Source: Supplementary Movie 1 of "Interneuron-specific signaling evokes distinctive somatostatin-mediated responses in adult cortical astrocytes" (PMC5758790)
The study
The authors use light to activate one of two classes of inhibitory interneuron, parvalbumin (PV) or somatostatin cells, in adult mouse somatosensory cortex, and image calcium in nearby astrocytes.

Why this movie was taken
It covers the PV case. One astrocyte in layer 2/3 of a urethane-anaesthetised PV-Cre mouse was imaged by two-photon microscopy. Viral vectors put the light-gated channel ChR2 in PV interneurons and the cytosolic calcium sensor GCaMP6f in sparse astrocytes (brighter when calcium rises; the display appears to be pseudocoloured from dark blue to green and yellow). Three recordings of the same field are stacked and play together: top, baseline (Bsl); middle, after 10 blue-light pulses (Stim 10); bottom, after 30 pulses (Stim 30). Pulses were 150 ms at 1 Hz. Each recording lasts 160 s, acquired at 1 frame per second and played at 15. The stated scale bar is 10 µm, not evident in the frames seen; no clock is printed.

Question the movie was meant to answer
Does astrocyte calcium activity differ between baseline and after each PV stimulation and, if so, where in the cell?

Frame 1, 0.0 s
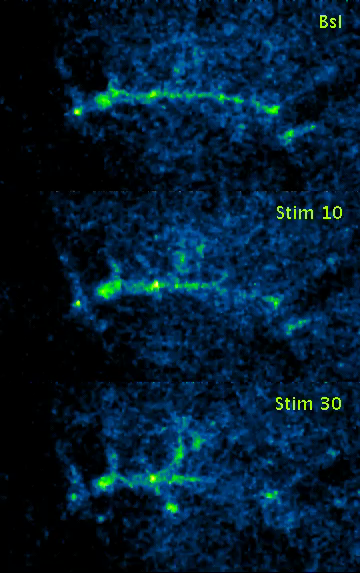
This is one astrocyte in layer 2/3, and the frame shows its branches more clearly than any cell body, which I can't identify with confidence. An astrocyte fires no action potentials; its excitability is largely calcium, released from internal stores or entering across the membrane. Small, local rises in processes are common, while rises that reach the soma are rarer. PV interneurons release GABA, and in other work astrocytic GABA-B receptors can couple this to IP3-dependent calcium release over seconds. The experiment asks whether driving PV cells with 10 or 30 light pulses changes this activity, and in which compartment.

At the start, calcium looks low and uneven in all three recordings. GCaMP6f outlines a main process with brighter spots along it, against a dim haze that is probably fine branchlets plus noise. These spots may be thicker, sensor-rich segments or local calcium elevations; one frame can't separate them. The process runs long and continuous at baseline, but its far part fades in Stim 10 and is mostly missing in Stim 30, where an upward side branch and a separate spot below stand out. That probably includes a slight focal shift, so only changes over time within each recording will count as responses.

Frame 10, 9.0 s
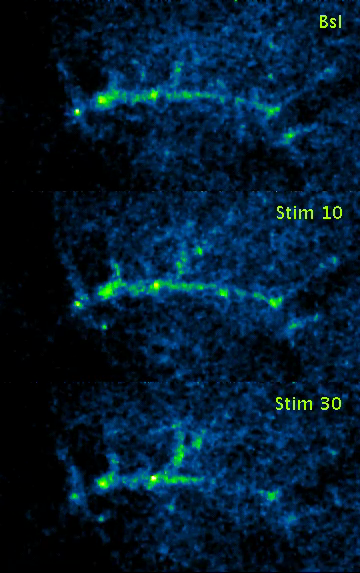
The astrocyte shows only small, local changes, with no rise spreading through its processes in any recording. The clearest change is in Stim 30, where the separate spot below the main process fades steadily to a faint remnant by 9 s. That could be a microdomain, a patch of raised calcium in a branchlet, being cleared by pumps back into stores or out across the membrane. The background grain persists for several seconds, so the display appears averaged over roughly 6 s; the true fall may have been quicker, and brief events will look longer and gentler than they were.

Focus is a real alternative: the link between the main process and the upward side branch weakens over the same seconds, while that branch stays bright. In Stim 10 the far part of the process gradually becomes continuous out to its end, and the baseline process dims slightly. Slow tissue drift could produce all of this, so none yet counts as a PV-evoked response. The persistent bright spots along the process are probably mostly thicker, sensor-rich segments.

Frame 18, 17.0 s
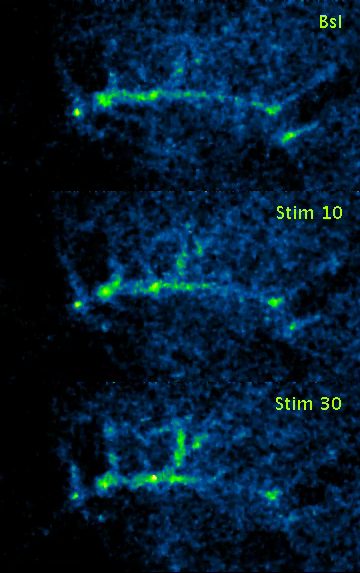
The astrocyte's calcium stays patchy, and the largest local rise is in Stim 30, where the upper half of the upward side branch brightens by about half between 9 and 15-16 s and fills in toward its tip. Faint branchlets emerge beside it and above the near end, while the separate spot disappears. Local store release or calcium entry in that branch could do this, but scattered gains and losses also suit a focal shift.

A smaller rise appears at baseline, without PV stimulation. A short process just beyond the far end of the main process brightens by about a quarter between about 10 and 16 s and stays bright at 17 s, while the adjacent far end barely changes. That fits a spontaneous microdomain event, perhaps IP3-dependent store release or local calcium entry, and shows that changes approaching this size need no PV drive.

In Stim 10 the far part of the main process fades again, including a spot midway along it, so its earlier gain was temporary. No PV effect is established yet.

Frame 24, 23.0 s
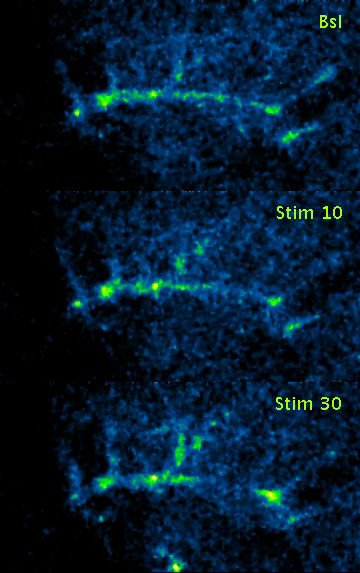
After the 30 PV pulses, the astrocyte now shows its strongest candidate calcium events so far, in two separate patches that rise over the same few seconds. The far end of the main process brightens steadily from about 18-19 s, roughly doubles, and widens back along the process. A spot far below the main process, at the edge of the field and well away from the one that faded earlier, appears at 18 s and is several times brighter than its surroundings by 23 s.

The stretch between the far end and the middle of the process stays dim, so neither patch looks like part of a wave through the cell. Their shared timing could reflect a common trigger, such as GABA acting through GABA-B receptors and local IP3-dependent store release, but coincident spontaneous microdomains or a focal shift could also do it. The upward side branch gives up much of its 16 s gain meanwhile and the near end dims slightly, so drift may contribute, but the far end's strong gain favours calcium.

At baseline the short process stays bright while a faint neighbouring branch fills in, and Stim 10 gains only modestly in that same short process. Two patches in one recording suggest, but don't establish, a PV effect.

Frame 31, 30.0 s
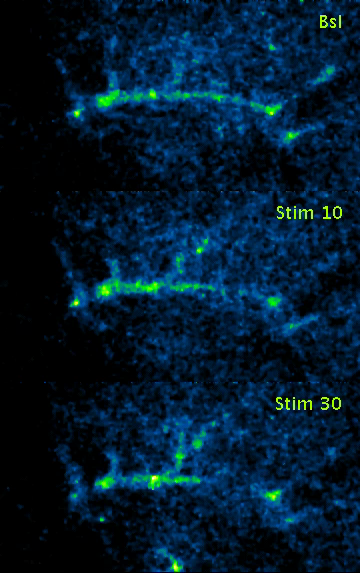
The far-end calcium event in Stim 30 is now subsiding without having spread. The patch stays strong until about 26 s, then shrinks back to the tip by 30 s, giving a rise and fall of roughly 10 s, some of it contributed by the display's averaging. That is plausible for a local store-release event, with calcium then returned to stores by SERCA pumps or expelled across the membrane. The edge spot below the main process, which rose in the same seconds, stays bright. The two patches may therefore share a trigger but clear differently, and a single uniform loss of focus explains the far-end fall less well.

Elsewhere in Stim 30, the bright site midway along the main process strengthens modestly, and the upward side branch looks more connected at its base but thinner above. In Stim 10, the equivalent midway site dims while a distal side-branch spot gains slightly.

At baseline the far end also brightens modestly by 30 s, as the short process beyond it contracts. This site can therefore vary without PV stimulation, which keeps a PV effect unproven.

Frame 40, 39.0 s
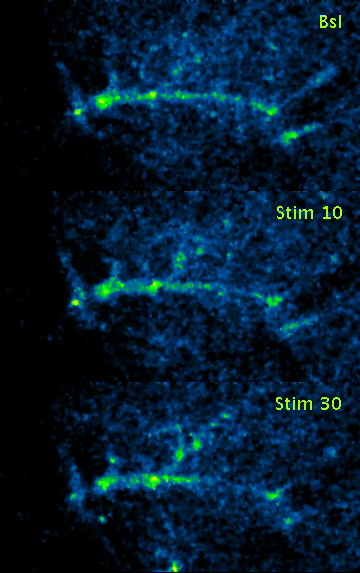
The astrocyte keeps producing small, separate calcium fluctuations, still without a wave through its processes or a clear PV-dependent change. At baseline the short process beyond the far end, which had contracted by 30 s, brightens again and extends by about 36 s. This could be a second spontaneous microdomain event at the same site, but the neighbouring thin branch also becomes more continuous, so both may be moving further into focus.

In Stim 10 the last stretch of the main process regains signal from about 36 s, and the short process beyond it strengthens gradually. A modest distal calcium rise would fit, but this resembles the recovery seen without stimulation.

In Stim 30 the far-end patch stays small, and the branchlet above the edge spot fades while that spot remains. The side branch's distal spots and a branchlet tip above the near end brighten as the branch's basal link thins. Local calcium entry or store release could do this; such mixed gains and losses also suit drift.

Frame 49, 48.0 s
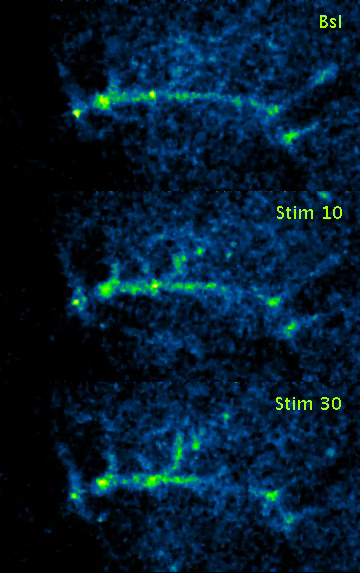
The astrocyte still shows no spreading calcium wave, but in Stim 30 the near end of its main process brightens. The spot beyond the near end gains by about half between 39 and 48 s, and the large near-end swelling gains by about a sixth. A calcium rise there is possible, yet the tissue shifts slightly sideways over the same seconds and the spot only reaches the brightness it has in the other recordings, so refocusing is at least as likely.

The side branch regains its link to the main process and becomes a continuous stem by 48 s, while its arched upper branchlet fades. The branchlet above the near end likewise loses its bright tip as its stem appears. This paired exchange weakens my suggestion that those tips brightened through calcium entry or release. The edge spot, bright since about 18 s, drops to a remnant between about 44 and 48 s; calcium clearance could explain this, but so could the same shift.

In Stim 10 the short process beyond the far end gathers its signal into a compact patch at its base from about 44 s, as its outer part dims. That is a plausible local microdomain, but baseline showed similar brightness there without PV stimulation. At baseline, the far part of the main process dims. A PV effect remains unproven.

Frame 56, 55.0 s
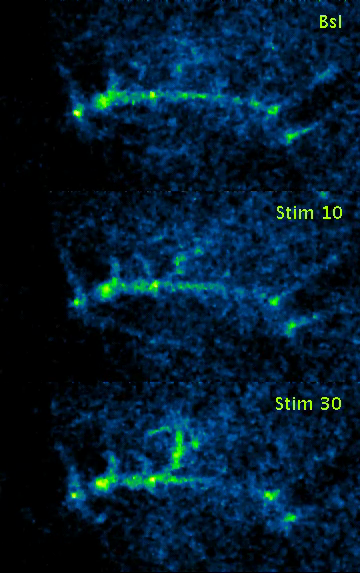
After the 30 PV pulses, the astrocyte's upward side branch shows one of the movie's stronger candidates for a local calcium rise. Its stem was already starting to brighten at about 47-48 s, and the upper half has gained more than half again by 55 s, though the lower half remains brightest. The arched branchlet near its top reappears by 52 s and strengthens with it. At 48 s I read stem and arch as trading places in focus; their joint gain now weakens that reading. Store release or calcium entry confined to this branch would fit, with GABA-B signalling only one possible trigger.

The junction with the main process does not brighten, but the near-end swelling gains by about a fifth and the near part of the main process more modestly. With a dim junction between them, these look like separate changes and not a spread from the branch.

Drift still contributes, probably: the outermost spot beyond the branch fades by 52 s, the stem's link to the main process thins again, and the edge spot is lost. In Stim 10 the corresponding side-branch spots fade as the short process regains its outer part, while baseline changes little. The difference is suggestive, but no wave spreads and PV dependence remains unproven.

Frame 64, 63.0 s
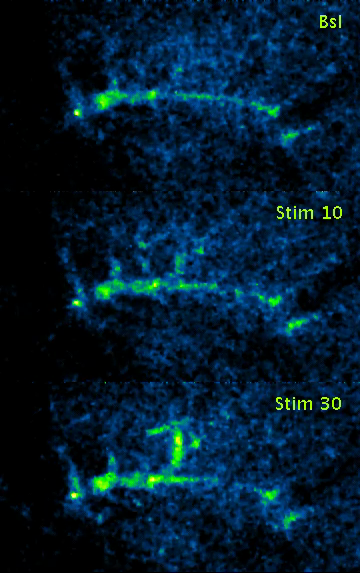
After the 30 PV pulses, the astrocyte's upward side branch goes on brightening, which strengthens the case for a calcium rise confined to that branch. The upper half gains about 40% while the lower half levels off, so the brightest part moves upward by 62-63 s, and the arched branchlet thickens and strengthens. Continued store release or calcium entry, with the most active site shifting along the branch, could produce this. A slow tilt of the branch through focus could too, because its link to the main process stays faint and a smaller branchlet near the main process fades.

The near-end swelling and the spot beyond it also brighten further, the spot by about a third, while the main process gains modestly on both sides of the branch point. With the link so faint, this is not a wave leaving the branch; it may be a second calcium domain or continued refocusing.

In Stim 10 a new spot appears by about 60-62 s near where the arch ends in Stim 30, and the short process beyond the far end brightens. Local activity therefore rises there too. At baseline the thin neighbouring branch fades and the short process dims. The side-branch contrast suggests a PV effect, but one cell's differing focus can't establish it.

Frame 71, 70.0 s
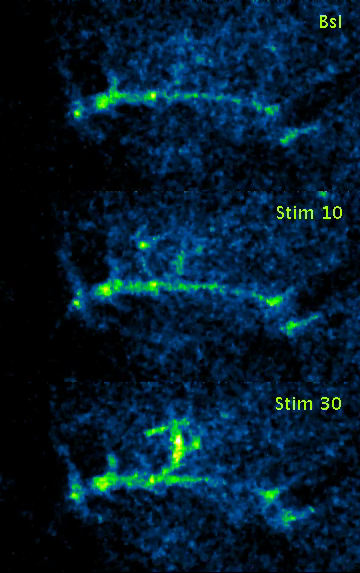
After the 30 PV pulses, the astrocyte's calcium signal in the upward side branch climbs further and now involves more of the branch. The stem reaches its brightest yet by 68-70 s, peaking in its upper half; its link to the main process returns, and the small branchlet beside it joins the stem. At 63 s the faint link favoured a tilt through focus; link and stem now gain together, so calcium spreading within the branch is more likely, though a whole branch moving into focus could look similar. Repeated IP3-dependent release along the branch could sustain a rise this long. The main process shows no matching gain, so the signal stays compartmentalised.

In Stim 10, the spot near the arch site strengthens by about 66-68 s and holds while the side-branch stem thins slightly, a smaller local candidate. The near-end spot dims in all three recordings, including baseline, so that change needs no PV drive.

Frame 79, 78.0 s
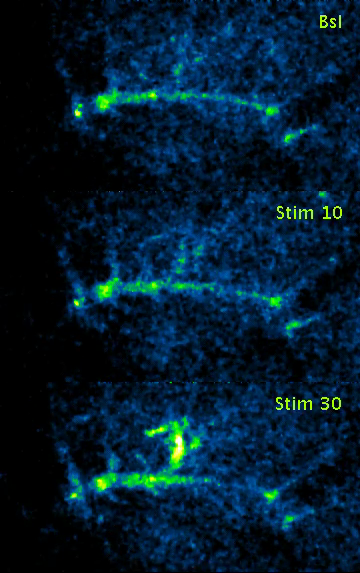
After the 30 PV pulses, calcium in the astrocyte's upward side branch appears to rise still further. The stem's brightest core lengthens and intensifies until about 75 s, then climbs only slowly. The near part of the main process gains by about a sixth by 75 s, but the small neighbouring branchlet separates from the stem again, the link to the main process weakens after its peak, and the branchlet above the near end fades. That loss of connection weakens my 70 s idea of calcium spreading into the small branchlet, but a rise centred on the stem still fits. Ongoing IP3-dependent release or calcium entry could sustain it, with clearance limiting its spread.

In Stim 10, the spot near the arch site fades quickly from about 71 s and is nearly gone by 76 s, completing a local transient with a half-height width of about 10 s that took the site to nearly four times its resting level. The main process there stays fairly steady, so calcium clearance is plausible.

At baseline, faint beads appear by 77-78 s where the side branch lies. The branch is therefore at least partly in focus there yet far dimmer, which modestly favours calcium over focus in Stim 30. PV dependence remains unproven.

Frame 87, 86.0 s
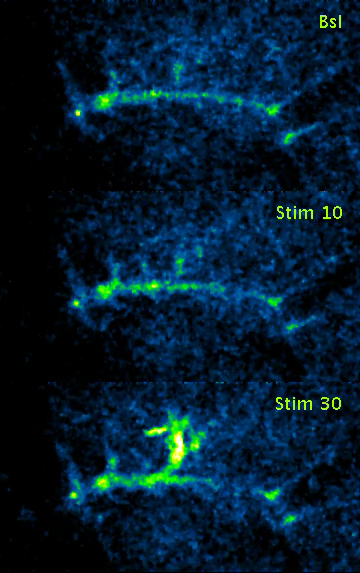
After the 30 PV pulses, the astrocyte's raised calcium now occupies most of the upward side branch, including its fine branchlets. From about 81 s the bright core extends toward the base, the arched branchlet and the small neighbouring branchlet intensify, and by 85-86 s a second twig shows at the top. This revives the idea of spread within the branch, which I had weakened at 78 s. Calcium diffusing along it, or calcium-sensitised IP3 receptors releasing more from stores, could recruit these parts over seconds.

The link to the main process also thickens, and the junction brightens slightly, but the near part of the main process thins and dims. The signal therefore reaches the junction without becoming a wave; the larger volume there and clearance may limit it.

At baseline and in Stim 10, the side branch's lower part shows as a short, dim stem by 85-86 s, so it lies at least partly in focus in all three recordings. That strengthens the calcium reading, though drift may still expose some twigs and PV dependence remains unproven.

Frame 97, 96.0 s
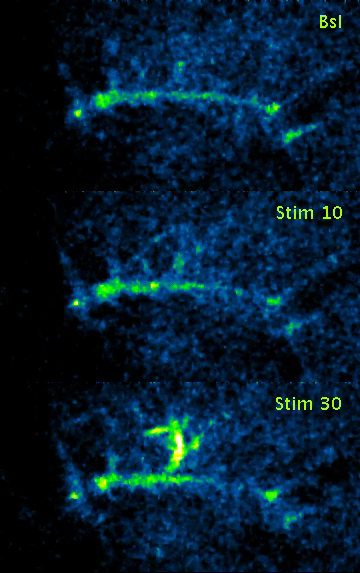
After the 30 PV pulses, the astrocyte's side-branch calcium signal has stopped climbing and sits on a plateau, perhaps beginning to decline at its edges. The stem's core stays very bright but narrows slightly, while the top twigs and small neighbouring branchlet thin. The arched branchlet loses some of its peak intensity even as it joins the stem more continuously. More than 40 s after the branch began to brighten, release or entry is probably close to balanced by SERCA uptake and export, with clearance perhaps gaining first in the finest branchlets, where surface area is large for their volume.

The link to the main process weakens again by 93-96 s and the main process gains no lasting signal, so the rise remains compartmentalised. The thinning link and twigs could also reflect a slight focal shift.

In Stim 10 the side-branch stem dims, and at baseline it shrinks to a spot. Neither develops a comparable rise, but one cell still cannot establish PV dependence.

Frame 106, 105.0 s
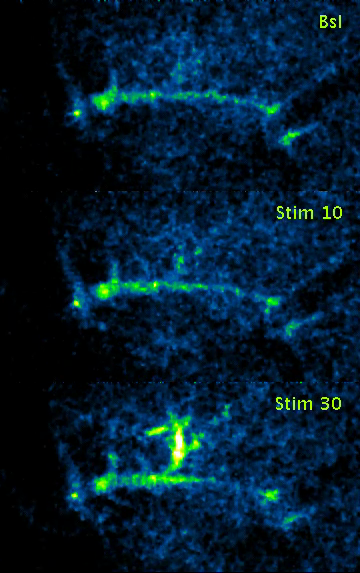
After the 30 PV pulses, the astrocyte sustains and slightly raises its side-branch calcium signal instead of clearing it. The stem's upper half gains about a tenth over its 96 s level and the saturated core broadens, nearly a minute after the rise began, and the top twigs regain signal. My earlier hint of decline from the branch's edges therefore looks premature. Such a plateau probably needs continuing store release or calcium entry to offset clearance, and the display's ceiling may hide part of any further climb.

The junction on the main process brightens by about a fifth although the link to it does not strengthen, and no wave follows. By 102-105 s the outermost spot beyond the branch returns. The branchlet above the near end regains its tip as its lower part fades, which fits some focal shift, and the arch's separation from the stem may be focal too.

In Stim 10 the far part of the main process becomes more continuous while its side branch narrows; at baseline that branch's spot fades. Neither shows a comparable rise.

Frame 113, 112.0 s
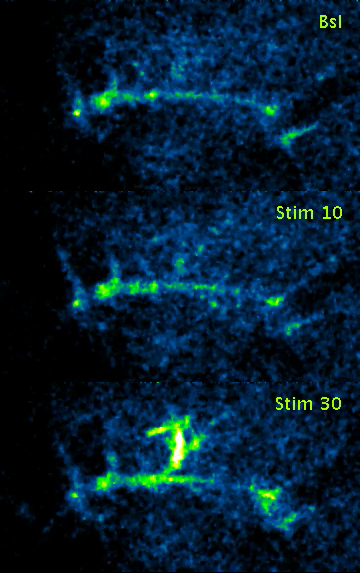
After the 30 PV pulses, the astrocyte starts a second local calcium event at the far end of the main process, while the side branch holds its plateau. From about 108 s the far-end patch spreads into a triangular area, reaching toward the short process beyond it, which also brightens by 110-112 s. Local store release recruiting neighbouring branchlets would fit. The stretch back toward the side branch stays dim apart from a small spot near the patch, so this looks like a separate domain, not a wave arriving from the branch. The same site was active at about 19-30 s, so it may be a recurrent release site.

The stem's bright core lengthens slightly, the arch rejoins it, and its link to the main process strengthens while the outermost spot fades. Calcium may be reaching farther down the branch, though a slight tilt could contribute.

Neither baseline nor Stim 10 shows a matching far-end expansion. Newly exposed branchlets could still contribute, and PV dependence remains unproven.

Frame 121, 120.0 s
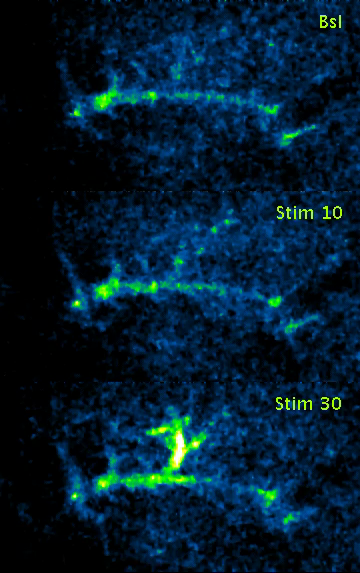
After the 30 PV pulses, the astrocyte's side branch reaches its highest calcium signal at about 115-117 s, and the rise now extends a short way into the main process. The link and junction brighten with the stem, and the main process just beyond the junction gains by about a tenth and thickens by 118-120 s, while the stretch farther out stays dim. Calcium diffusing or being released past the branch point would fit, halted within a short distance by clearance and the larger volume. By 120 s the stem's upper half and arch are dimming slightly as the small neighbouring branchlet extends outward.

The second far-end event is already subsiding. The triangular patch holds until about 115-116 s, then shrinks and dims by 120 s along with the base of the short process beyond it. This repeats the roughly 10 s course seen at 19-30 s, supporting a recurrent release site where SERCA uptake and export soon overtake release. The main process brightens over the same seconds, so general defocus explains this fall poorly. The two domains probably differ in how long release or entry continues.

In Stim 10, the short process lengthens and distal side-branch spots strengthen modestly as spots below the main process fade. Baseline changes little.

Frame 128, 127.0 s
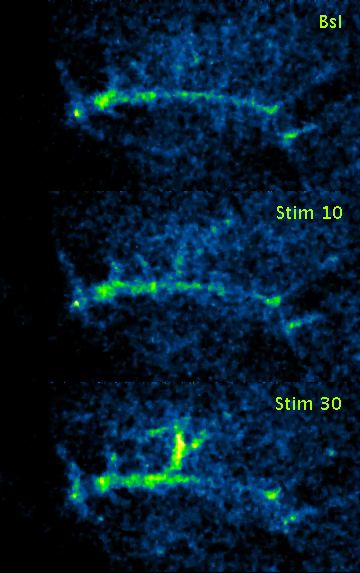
After the 30 PV pulses, the astrocyte begins to clear calcium from its side branch, ending a plateau of roughly 40 s. From about 120 s the stem's core narrows and dims steadily, losing close to a third by 127 s. The arched branchlet falls faster, by nearly half, and the top twigs and small neighbouring branchlet weaken, so the arch has almost separated from the stem. The simplest reading is that release or entry has dropped below SERCA uptake and export, with thin branchlets emptying readily. The core had been at or near the top of the display range, so its true fall may be larger.

The link and the main process just beyond the junction dim along with the branch, undoing their rise at 115-120 s, while the near-end swelling hardly changes. That pattern favours calcium falling in the branch and its base over general defocus. However, the branchlet above the near end again regains its tip as its lower part fades, so some focal shift probably contributes.

The far-end patch shrinks further, completing its second event. Stim 10 loses some distal side-branch signal and baseline changes little, so neither shows a comparable decline from a raised state.

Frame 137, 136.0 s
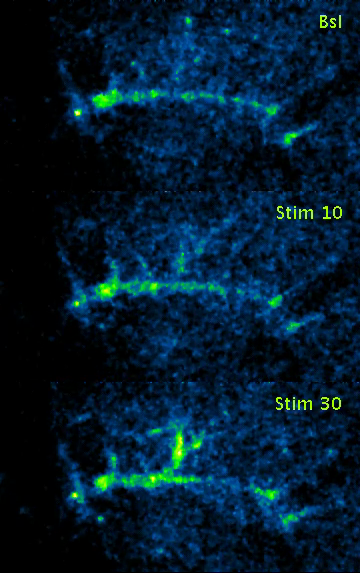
After the 30 PV pulses, the astrocyte's clearance of its side branch slows and levels off by about 133 s with the branch still raised. The stem's core narrows and dims until then, to a little over half its peak signal, and barely changes through 136 s, while the arched branchlet shrinks to a short segment. The stem still outshines the same branch in the other two recordings two- to threefold. Residual release or entry probably again balances SERCA uptake and export, at a lower level.

Meanwhile the far-end patch lengthens back along the main process from about 132-134 s, and the short process beyond it becomes more continuous. This could be a third event at the recurrent site, but the gain is mainly in extent. The branchlet above the near end and a spot below it also strengthen, so refocusing is a serious alternative.

In Stim 10, the distal side-branch spots fade while its lower stem persists. At baseline, a small isolated spot appears above the main process from about 132 s and strengthens, possibly a spontaneous microdomain. Local changes therefore continue without PV drive.

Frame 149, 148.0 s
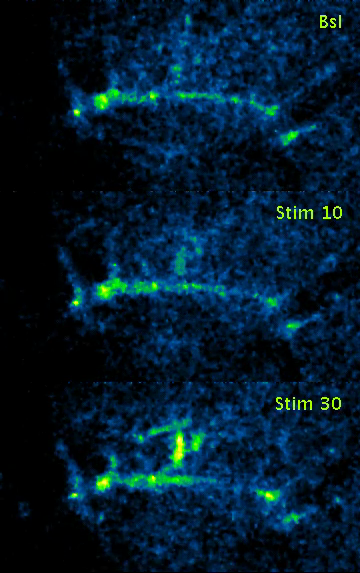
After the 30 PV pulses, the astrocyte's side branch holds its reduced but raised calcium and regains a little. From about 140 s the stem brightens by roughly a tenth, recovering only a small share of what it lost after 120 s. The small neighbouring branchlet thickens, and the arch lengthens outward to a new spot by 146-148 s, the branch's clearest gain. Renewed store release or entry slightly outpacing SERCA uptake and export would fit. The link to the main process thins meanwhile, so the signal again stays in the branch, although a tilt may help expose the arch.

The far-end patch spreads until about 140 s, then contracts into a brighter core. That gain in intensity favours a third event at this site, which I had doubted at 136 s, even as the short process beyond it fades.

In Stim 10 the lower side branch broadens but stays dim. At baseline its beads reappear while the isolated spot fades. Similar focus may therefore contribute, but neither approaches the Stim 30 signal.

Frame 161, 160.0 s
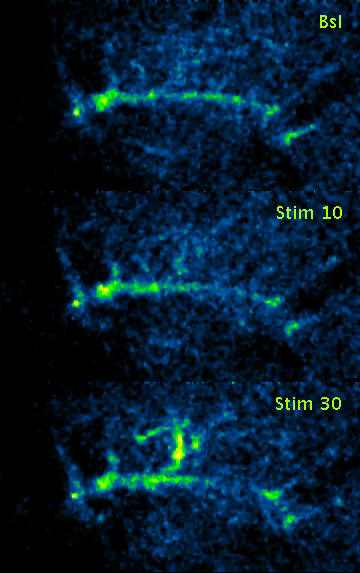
After the 30 PV pulses, the astrocyte's side branch ends the recording still holding raised calcium, with little net change in its stem. The stem stays near its 148 s level through 160 s, though its bright core narrows and its peak shifts toward the base. The outer end of the arch brightens further as the small neighbouring branchlet shrinks to a detached spot. Activity may be moving among the finest branchlets, or a slight tilt may be exchanging them. The link to the main process becomes continuous, yet the main process gains no lasting signal; the thickened link may be partly focal.

The far-end patch keeps its bright core until about 154 s, then dims, completing its probable third event.

In Stim 10 the near-end swelling brightens by about a fifth at 152-157 s and falls back, a brief local event or a focal change, as the side branch thins. At baseline the far process brightens by about a third by 157 s and the side-branch beads fade.

Overall, this cell shows its strongest, longest activity after 30 pulses, chiefly in one side branch and a recurrent distal site, with no cell-wide wave. Stim 10 adds only a few brief local rises. That fits a PV effect growing with stimulation, but differing focus and a single cell leave it unproven.

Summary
An astrocyte signals largely through calcium, released from internal stores or entering across the membrane, then cleared by pumps. In this cell, calcium changes stay local and no wave crosses the main process. Baseline shows small fluctuations, such as brightening of the short distal process from 10-14 s. Stim 10 adds a few brief local rises, the largest a nearly fourfold spot near the side branch at about 60-76 s.

After 30 PV pulses, the upward side branch rises briefly, peaking near 16 s. The far end of the main process and a spot at the field's edge then rise together from about 18 s; the far end falls by 30 s, the edge spot by 48 s. From about 47 s the side branch brightens again, climbs to a plateau by about 85 s and peaks at 115-117 s, when the nearby main process briefly brightens too. It falls from about 120 s to a little over half its peak by 133 s, then stays raised to 160 s. The far end rises again at 108-120 s and probably at 140-156 s.

GABA from PV cells could drive this: in hippocampal slices, interneuron firing raises astrocyte calcium through GABA-B receptors and IP3R2 (PMC5231406). The movie tests none of these steps. Focus differences and slow drift probably account for many smaller changes, and the display's averaging over roughly 6 s blurs onsets and lengthens brief events.

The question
Partly. In this cell, calcium activity is clearly stronger and longer in Stim 30 than at baseline, whereas Stim 10 exceeds baseline only slightly. The difference lies in processes: mainly the upward side branch (compare 39, 78 and 112 s) and, more briefly, the far end of the main process (112 s) and the edge spot (23 s). The near part of the main process brightens in both Stim 10 and Stim 30, partly with tissue shift, so it does not single out 30 pulses. The soma cannot be assessed because I can't identify it.

The same side branch is visible but dim in the other recordings at 78-86 s, so focus alone is an unlikely explanation. One cell, one trial per condition, a fixed order and no light-only control leave PV dependence unproven.

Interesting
1. The two active sites differ in timing: the far end rises for roughly 10-16 s and recurs, while the side branch stays raised for over 100 s. They may differ in store release, entry or clearance. I am fairly confident of the difference, less of its cause. Repeat trials with IP3R2 loss, or with external calcium removed in slices, would test this.

2. The side-branch signal passes its base only briefly, at its peak, and only a short way. Geometry, clearance or sparse release sites beyond the junction could confine it. Confidence is moderate, because the link shifts in focus. Volumetric imaging plus local IP3 uncaging on either side of the junction would test this.

3. The side branch's main rise begins only about 47 s into the recording, after the smaller rise near 16 s and the paired distal events near 20 s. This could reflect slow build-up, an indirect route or a spontaneous event. Confidence in any link to stimulation is low, as pulse timing is not shown. Repeated time-stamped trials, light-only controls and GABA-B blockade would separate these.

